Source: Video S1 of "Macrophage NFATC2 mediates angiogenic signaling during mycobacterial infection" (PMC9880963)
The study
The authors infect zebrafish with Mycobacterium marinum, a natural fish pathogen related to the tuberculosis bacterium, and study how the host signals for new blood vessel growth around granulomas (clusters of immune cells formed at sites of infection). Vegfaa is a secreted factor that promotes vessel growth.

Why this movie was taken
It is part of the basic description of infection in living larvae, without inhibitor or mutation. Double transgenic irg1:tdTomato; vegfaa:eGFP larvae were injected in the dorsal trunk with about 50–150 bacteria expressing eBFP2. Red marks macrophages, yellow reports vegfaa expression (eGFP shown in yellow), and blue marks bacteria. Blood vessels are not labelled. Single merged panel. The printed clock runs from 64:00:00 to 111:15:00, apparently hours after infection; 64 frames, so about 45 min apart. Scale bar 50 µm.

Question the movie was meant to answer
Where and when does the vegfaa reporter signal change at the infection site, and how does it relate to the positions of macrophages and bacteria?

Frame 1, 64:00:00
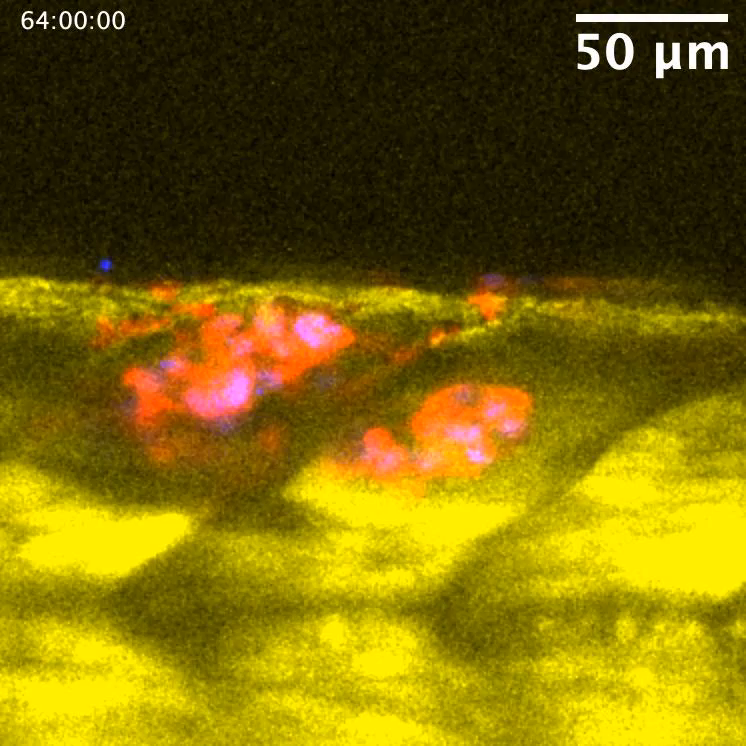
The dorsal trunk of this larva holds two early granulomas, each a compact group of tdTomato-labelled macrophages carrying *M. marinum*. In mycobacterial infection generally, macrophages engulf the bacteria but often fail to kill them; infected cells and newcomers then gather into granulomas. Macrophages in such lesions can induce Vegfaa, which acts on nearby endothelium and draws in vessels.

At 64 h, one cluster lies just beneath the dorsal skin and the other against the dorsal edge of a muscle segment. The eBFP2 signal mostly overlaps macrophages, in dense patches that suggest heavily loaded cells, so the bacteria are probably largely intracellular. A few smaller macrophages, some elongated, lie under the skin and may be moving to or from the clusters.

The vegfaa reporter is already strong in the chevron-shaped muscle segments and weaker along the skin, so any infection response must be read against this tissue background. The macrophages show no clear reporter signal of their own. Slight overlap near the skin and along the muscle-side cluster could be early expression, or muscle and skin signal superimposed in depth. The test is whether reporter rises inside the clusters. Because eGFP must be made and mature, and then persists, it will lag promoter activity and does not show where secreted Vegfaa goes.

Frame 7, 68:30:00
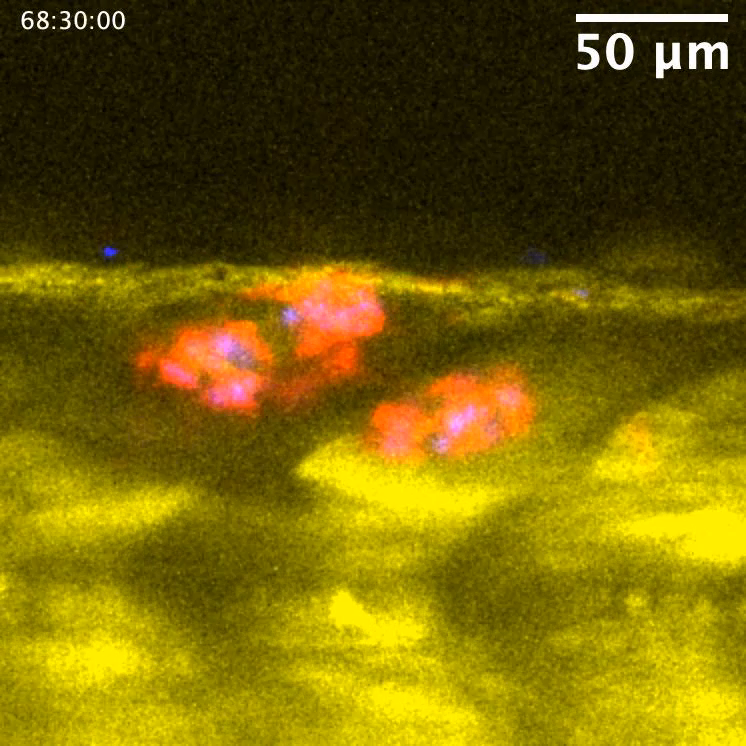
The macrophages of the granuloma beneath the skin are rearranging while holding on to their bacteria. Their connected mass first drew together, then opened around a central gap at about 67:45, and by 68:30 it forms two main lobes, one against the skin and one deeper. Such loose contacts suggest macrophages still crawling over one another, not yet locked into a mature, epithelioid granuloma. Each lobe carries *M. marinum*, and a small bacterial patch in the gap may be extracellular or inside a dim cell. The granuloma beside the muscle is loose too: a small group of its macrophages all but parts from the main mass at 65:30 and again at 67:45, and by 68:30 the two are back in contact.

Neither cluster shows a clear vegfaa rise; the reporter overlap at the skin-side lobe could still be skin signal. A faint tdTomato patch now overlaps reporter in the neighbouring muscle segment, perhaps a macrophage arriving or a cell lying over muscle. Muscle reporter looks weaker, but tissue drift through the focal plane or bleaching could explain that, so it does not establish falling expression.

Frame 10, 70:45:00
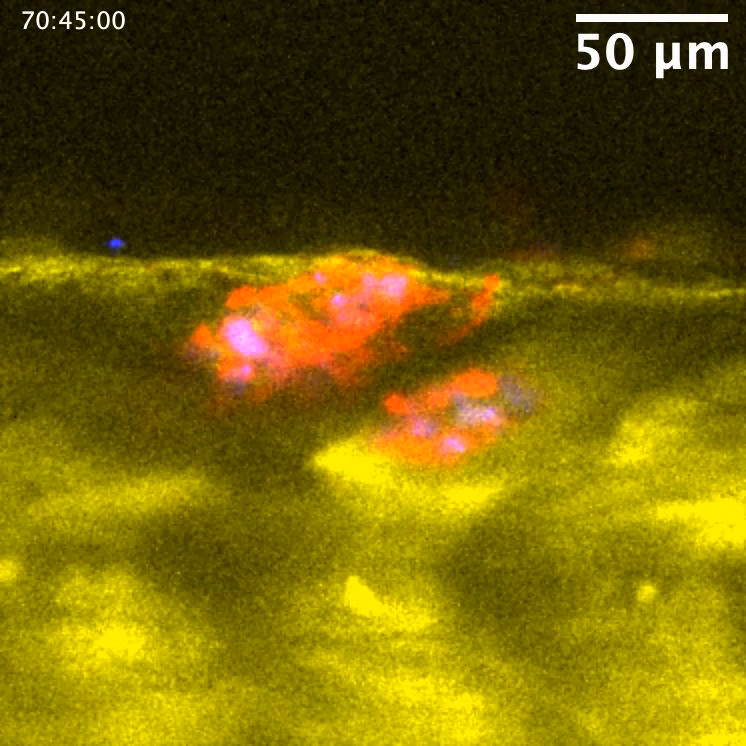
The macrophages of the skin-side granuloma have closed the gap between their two lobes, supporting the idea of loose, mobile contacts. The lobes stayed joined at their base at 69:15, rounded cells occupied the gap by 70:00, and by 70:45 one oblique mass runs from the skin inward, with thin macrophage processes or cells reaching along the skin. *M. marinum* is carried within it, densest in the deeper lobe. The bacterial signal drops out across the whole field at the two intermediate times, so it cannot show bacterial clearance.

The muscle-side granuloma is one compact mass at 69:15, then loosens into separate rounded groups by 70:00, as it has done before. By 70:45 bacteria at its far edge have little tdTomato around them. Their host macrophage may have died or moved out of focus.

Warmer patches in the deeper lobe around 70:00 could be early vegfaa expression, but they remain too weak to separate from overlap. The faint tdTomato patch over the neighbouring muscle has gone, consistent with a passing macrophage or a focus shift.

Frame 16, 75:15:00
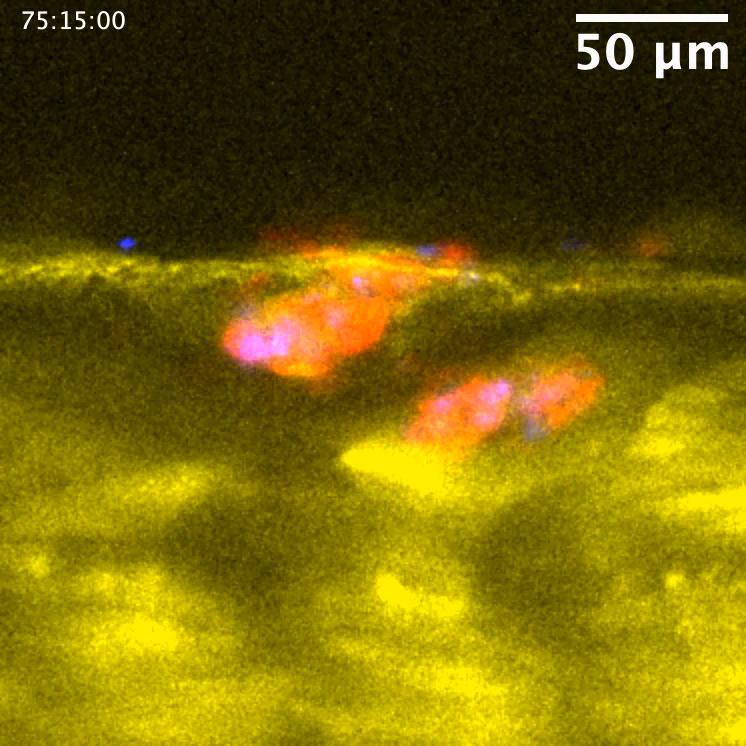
The macrophages of the skin-side granuloma part and rejoin again, so their contacts are still loose. By 72:15 a rounded deeper lobe has nearly separated from the skin-side cells. They reconnect by 73:00, and by 75:15 the deeper lobe is compact, with *M. marinum* concentrated at its far end. Macrophages and bacteria also appear along or just outside the skin line, perhaps by dispersal or through a focus shift.

The muscle-side granuloma stretches along the muscle edge and resolves into two macrophage groups with bacteria between them. Macrophages now flank bacteria that earlier had little tdTomato around them, so cells probably moved in, though refocusing could contribute.

Bacterial signal returns at every third time point, suggesting that eBFP2 was imaged less often. Without it the clusters look warmer, which weakens my reading at 70:00. Yellower patches inside the deeper lobe from 73:00 are better candidates for early vegfaa expression, since they also appear when eBFP2 is present, but they are small and shift between time points.

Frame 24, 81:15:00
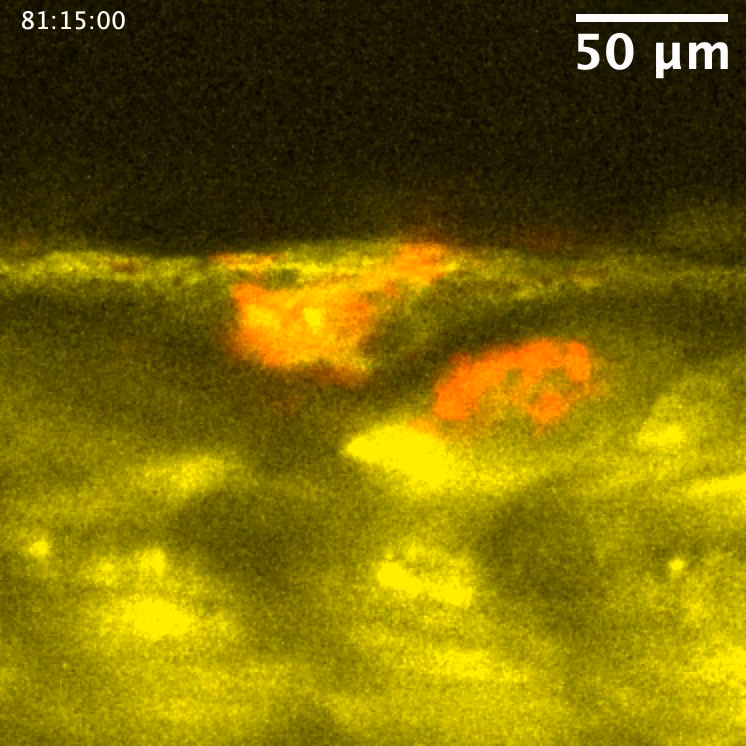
The skin-side granuloma now gives the best evidence so far that vegfaa is being switched on within an infected cluster. Reporter patches persist in its deeper lobe from 76:00 and occupy much of its core by 81:15, below the skin line. The muscle-side granuloma serves as a comparison: imaged at the same times without eBFP2, it stays mostly tdTomato-like, so the missing bacterial channel alone cannot explain the difference. The source is probably a subset of macrophages, but another cell type among them, overlapping tissue or autofluorescence from dying cells remains possible.

Macrophages keep rearranging around this core. At 78:15 a reporter-poor group sits beside it; by 80:30 that side has thinned to strands reaching the skin, through migration, death or a focus shift. At 77:30 *M. marinum* is spread more widely through the lobe than at 75:15.

The muscle-side macrophages break into lobes, regroup by 79:00, then arch around a tdTomato-poor gap. Bacteria lay among these cells at 77:30, but whether they fill the gap now cannot be judged without eBFP2.

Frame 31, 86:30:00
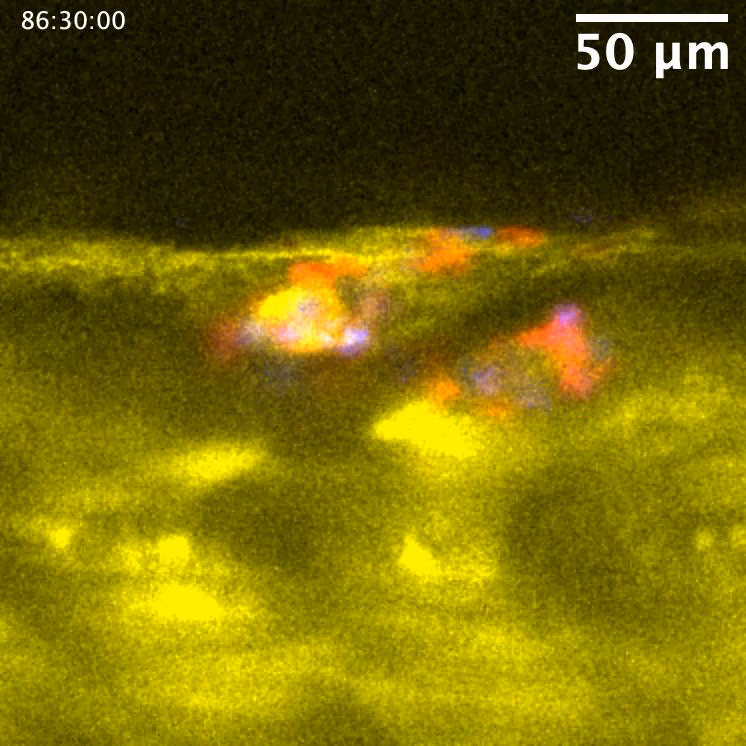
The skin-side granuloma is now strongly raising vegfaa in its core. After 82:45 the core rounds into a compact ball, and by 85:45–86:30 its reporter rivals the brightest muscle while the muscle itself does not brighten, so the rise is local. Adjoining macrophages, including the strand reaching the skin, stay mostly tdTomato-like, so only some cells respond. Reporter-positive macrophages are the likeliest source, though another cell type packed among them remains possible.

Dense *M. marinum* lies inside this core at 82:00 and mainly along its deeper edge by 86:30. Yet the muscle-side macrophages also carry bacteria at 82:00 and show no clear reporter rise, so infection alone does not predict the response; local conditions such as hypoxia or cell state may matter.

The muscle-side granuloma compacts by 83:30, then stretches and splits. By 86:30 faint, diffuse bacteria occupy a tdTomato-poor middle between macrophages, suggesting host-cell death or departure, or loss of focus.

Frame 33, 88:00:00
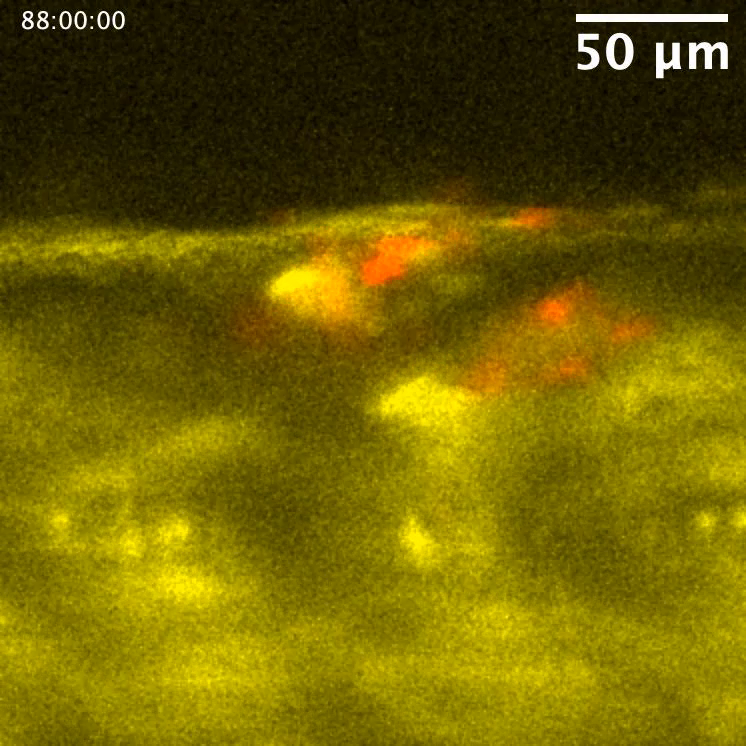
The skin-side granuloma keeps its local vegfaa response, and its core now resolves into two parts. A compact cap on the side toward the skin is reporter-rich with little visible tdTomato, while the deeper part carries both signals. The mixed part fits macrophages expressing vegfaa; the cap could be a macrophage with low tdTomato or another cell type, so it weakens my assumption that macrophages account for all the reporter. By 88:00 the reporter-bright area has shrunk by about a third, yet the cap is as bright as at 86:30. Muscle signal also fades and blurs and the whole larva shifts, so a change of focal depth is likelier than falling expression.

A bright, reporter-poor macrophage group now lies just beneath the skin close to the core. It probably moved in from the skin-line cells or from the core's edge; either way, neighbours still differ in response.

The muscle-side macrophages go from a bright arc to scattered small bodies around a dim, mixed-signal middle, through dispersal, death or defocus. That haze is too weak to call vegfaa induction, and bacteria cannot be placed without eBFP2.

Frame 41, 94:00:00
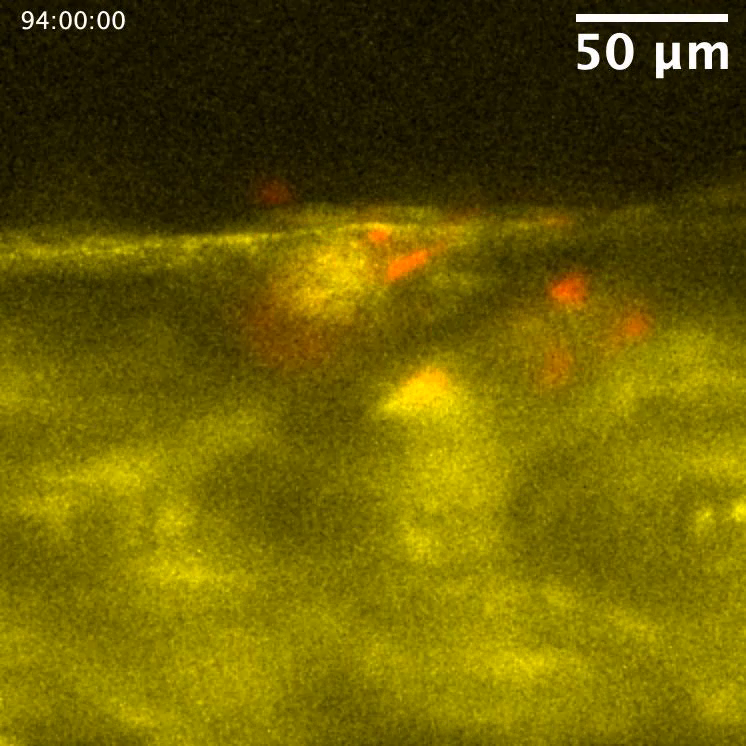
The skin-side granuloma keeps its vegfaa response while its cells keep moving. Its reporter dims at 90:15, recovers at 91:00–91:45 with the tdTomato-poor cap prominent again, then becomes a broad haze by 94:00. The recovery supports a focus shift behind the earlier dimming. The final haze could likewise be cells moving in depth, or the core loosening; persistent eGFP makes rapid promoter shut-off a poor explanation. *M. marinum* lies along the core's deeper edge at 91:00 and looks more diffuse by 93:15. Reporter-poor macrophages arch over the core at 88:45, but only a few remain distinct beside it by 94:00.

The muscle-side granuloma is down to a few separated macrophages, its tdTomato area falling by more than half between 88:00 and 94:00, with diffuse bacteria beside or between them at 91:00 and 93:15. This fits host-cell loss or departure, still without a clear reporter rise. From 88:45 a macrophage sits on the dorsal tip of the muscle segment beneath this granuloma; its mixed signal is probably overlap with that reporter-rich muscle.

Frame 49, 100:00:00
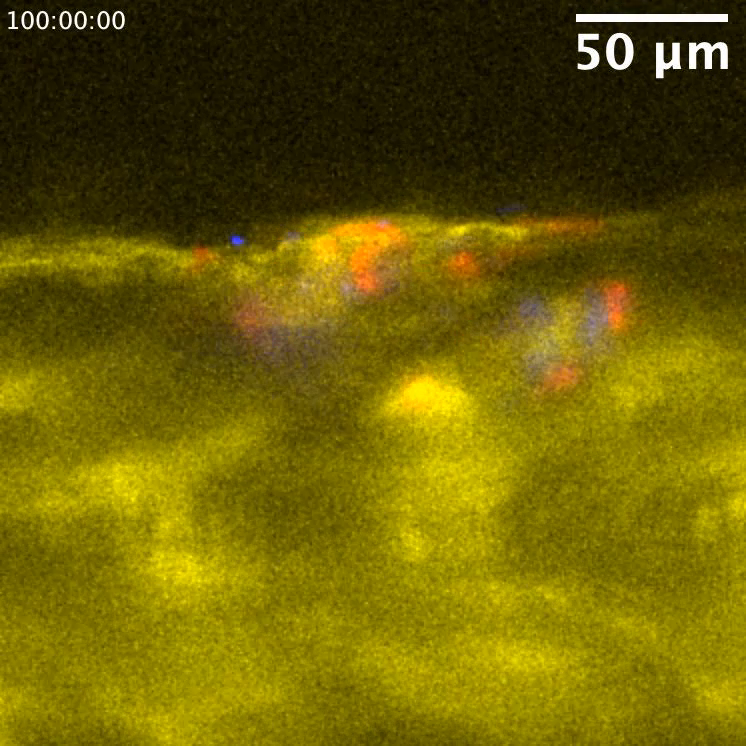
The brightest vegfaa reporter is now the dorsal tip of the muscle segment beneath the muscle-side granuloma, with a macrophage lying against it. This tip was strongly reporter-positive from the start of the movie. It gains less than 10% between 94:00 and 100:00 and does not regain its level before 87 h, so retained muscle expression under an overlying macrophage explains the mixed signal better than new induction. A second, reporter-poor macrophage touches the tip at 99:15 and is gone by 100:00.

In the skin-side granuloma, the reporter contracts to a small bright patch at 96:15, then spreads into haze, and its bright area falls from about 500 to 200 µm² over the interval. Loosening or a depth shift would do this; with long-lived eGFP it need not mean that expression stopped. Macrophages flatten along the skin, one carrying dense *M. marinum* at 97:45, and by 100:00 a branched group reaches into the core, probably renewed recruitment. Bacteria stay diffuse in its deeper part.

Muscle-side macrophages flank bacterial patches that are now mostly outside them: nearly all bacterial area overlapped tdTomato until 84 h, about a fifth does at 100:00. This supports host-cell loss, death or irg1 shut-off; faint reporter between the macrophages could be muscle or early induction.

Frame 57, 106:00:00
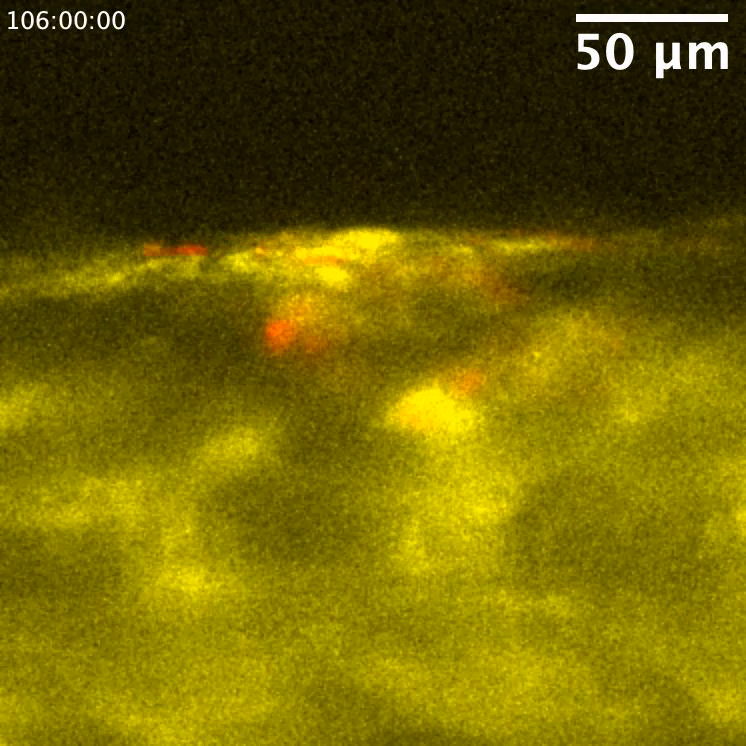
In the skin-side granuloma macrophages keep moving through the vegfaa-positive core. The branched macrophages flatten under the skin by 100:45. One dense *M. marinum* patch overlaps tdTomato there at 102:15, so some bacteria probably remain inside macrophages. A rounded mixed-signal body at 103:45, a good candidate for a vegfaa-expressing macrophage, is no longer distinct by 105:15. Bright, tdTomato-poor reporter then lies against the skin, with reporter-poor macrophages deeper. The skin line also shifts, so refocused skin could explain that brightness as well as new induction.

Muscle-side macrophages regroup among bacteria at 102:15, so recruitment probably continues despite host-cell loss, but they fade by 106:00. They leave a tdTomato-poor reporter patch about 1.3 times as bright as the muscle body below. It may be late vegfaa induction at a site that had stayed reporter-poor, or muscle coming into focus.

The reporter-rich muscle tip stays in place under its tdTomato-positive macrophage at 103:00–103:45 and looks broader, with less tdTomato, at 105:15–106:00. A reporter-poor macrophage touches it at 106:00. Shifts in depth or in the macrophage's position explain this without new expression.

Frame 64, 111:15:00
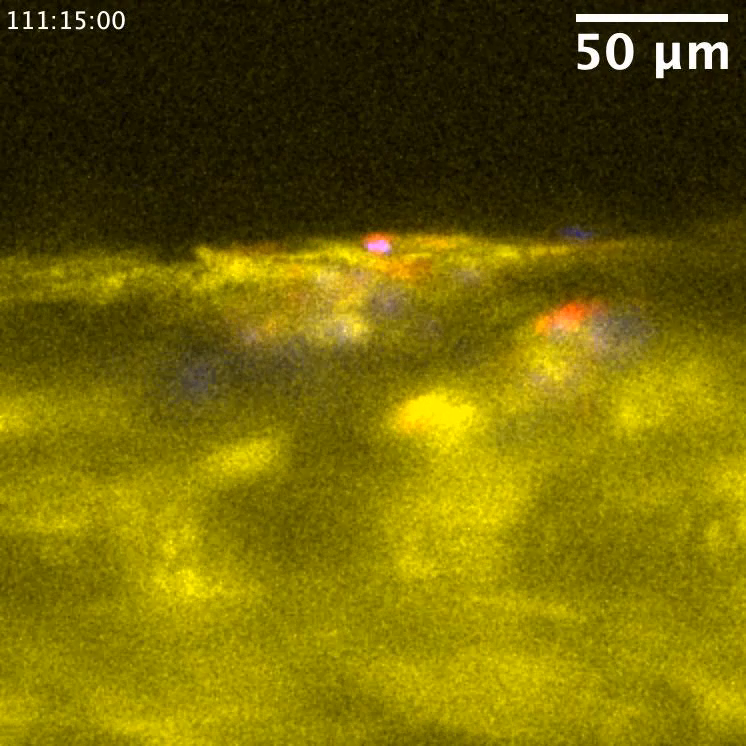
The vegfaa response ends the movie patchy at the skin side and newly visible at the muscle side, while macrophages keep turning over. At the muscle-side granuloma a macrophage appears by 107:30, rounds up by 109:45, then spreads beside diffuse bacteria by 111:15. Next to it, in a tdTomato-poor spot beside the bacteria, a reporter patch strengthens from about 1.3 to 1.5 times the muscle body below and ends brighter than any nearby muscle except the tip. Neighbouring muscle brightens less over the same hours, so refocusing explains part of the rise, but late local induction now seems plausible. The source could be a macrophage with low tdTomato, another cell type or muscle itself.

In the skin-side granuloma, the bright reporter against the skin fades by 107:30, consistent with refocused skin, but a reporter-bearing strand persists inward and overlaps diffuse bacteria by 111:15. Dense bacteria touch or overlap tdTomato at the skin at 109:00 and 111:15, so some are probably still intracellular; another dense patch at 109:00 lies in reporter-rich, tdTomato-poor tissue.

The muscle tip stays bright with tdTomato along one side, as expected for old muscle expression with a macrophage against it. Across the movie vegfaa rises locally and unevenly, and neither macrophage presence nor visible bacteria alone predicts where or when.

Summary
In mycobacterial infection generally, macrophages engulf bacteria but often fail to kill them and gather into granulomas; in zebrafish, infection-induced vegfaa needs macrophages and coincides with local hypoxia and vessel growth (PMC5362882). Here, two macrophage clusters in the dorsal trunk carried *M. marinum* at 64 h, one beneath the skin and one beside muscle. Neither showed a clear vegfaa response, although muscle and skin already expressed the reporter. Macrophages in both clusters repeatedly parted and regrouped.

In the skin-side granuloma, small reporter patches appeared from about 73 h and persisted from 76 h. Its bright reporter area rose from roughly 100–250 µm² before 72 h to 800–1,000 µm² at 80–84 h, and by 86 h the reporter filled a compact, rounded core. Adjoining macrophages stayed reporter-poor. The bright area shrank by 88 h as the larva shifted in depth, partly recovered at 91 h, and became hazy by 94 h. Meanwhile the muscle-side macrophages thinned, leaving bacteria with little tdTomato around them.

By 111:15 both sites held few bright macrophages and diffuse bacteria. The skin-side reporter was patchy, while a new reporter patch had strengthened beside the muscle-side bacteria since about 106 h. eGFP persists, so late signal need not mean continuing transcription.

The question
Partly answered. The vegfaa reporter clearly rises in the skin-side granuloma, from about 73–76 h to a maximum at about 80–86 h (compare 64:00, 75:15 and 86:30), while muscle does not brighten. This core overlaps macrophages and lies against dense bacteria, but many macrophages, including the bacteria-laden ones beside muscle, stay reporter-poor then. The muscle-side site may follow about 30 h later: from 106:00 to 111:15 a tdTomato-poor patch there grows from about 1.3 to 1.5 times the muscle body below. Thus the response is local, selective and probably staggered.

The bright muscle-tip body is not evidence of induction. That tip is reporter-rich from 64:00 and can be followed to the end, never exceeding its early brightness; a macrophage lies against it from the middle of the movie. Depth shifts, above all at 86–88 h, prevent firm cell assignment, and vessel responses are unlabelled.

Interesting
1. The two granulomas differ despite both carrying bacteria, and the muscle-side one may respond only late, after most of its bacteria have lost surrounding tdTomato. Oxygen, bacterial state or macrophage maturation might set a threshold. I am confident in the difference near 86 h, only moderately in the late rise, and not in the cause; this is one larva. Hypoxia and vessel reporters across many granulomas, with bacterial load measured, would test it.

2. Reporter-rich cells at 88:00 and 91:00–91:45, and the late muscle-side patch, show little tdTomato. They could be another cell type, or macrophages that lowered irg1 as they changed state; a zebrafish irg1 knock-in reporter marks macrophages at baseline and much more strongly on activation (PMC12886890). Confidence is low to moderate. An independent macrophage lineage label and confocal stacks would distinguish these.

3. Beside muscle, nearly all bacterial area overlapped tdTomato until 84 h, but only about a fifth at 100:00, while some dense bacteria remain within tdTomato at the skin at 111:15. Granuloma macrophages can necrose and release mycobacteria (PMC4509513), but irg1 shut-off, departure or defocus could mimic this here. Confidence is moderate that tdTomato is lost, low that cells died. A death dye with a constitutive macrophage membrane label would test it.

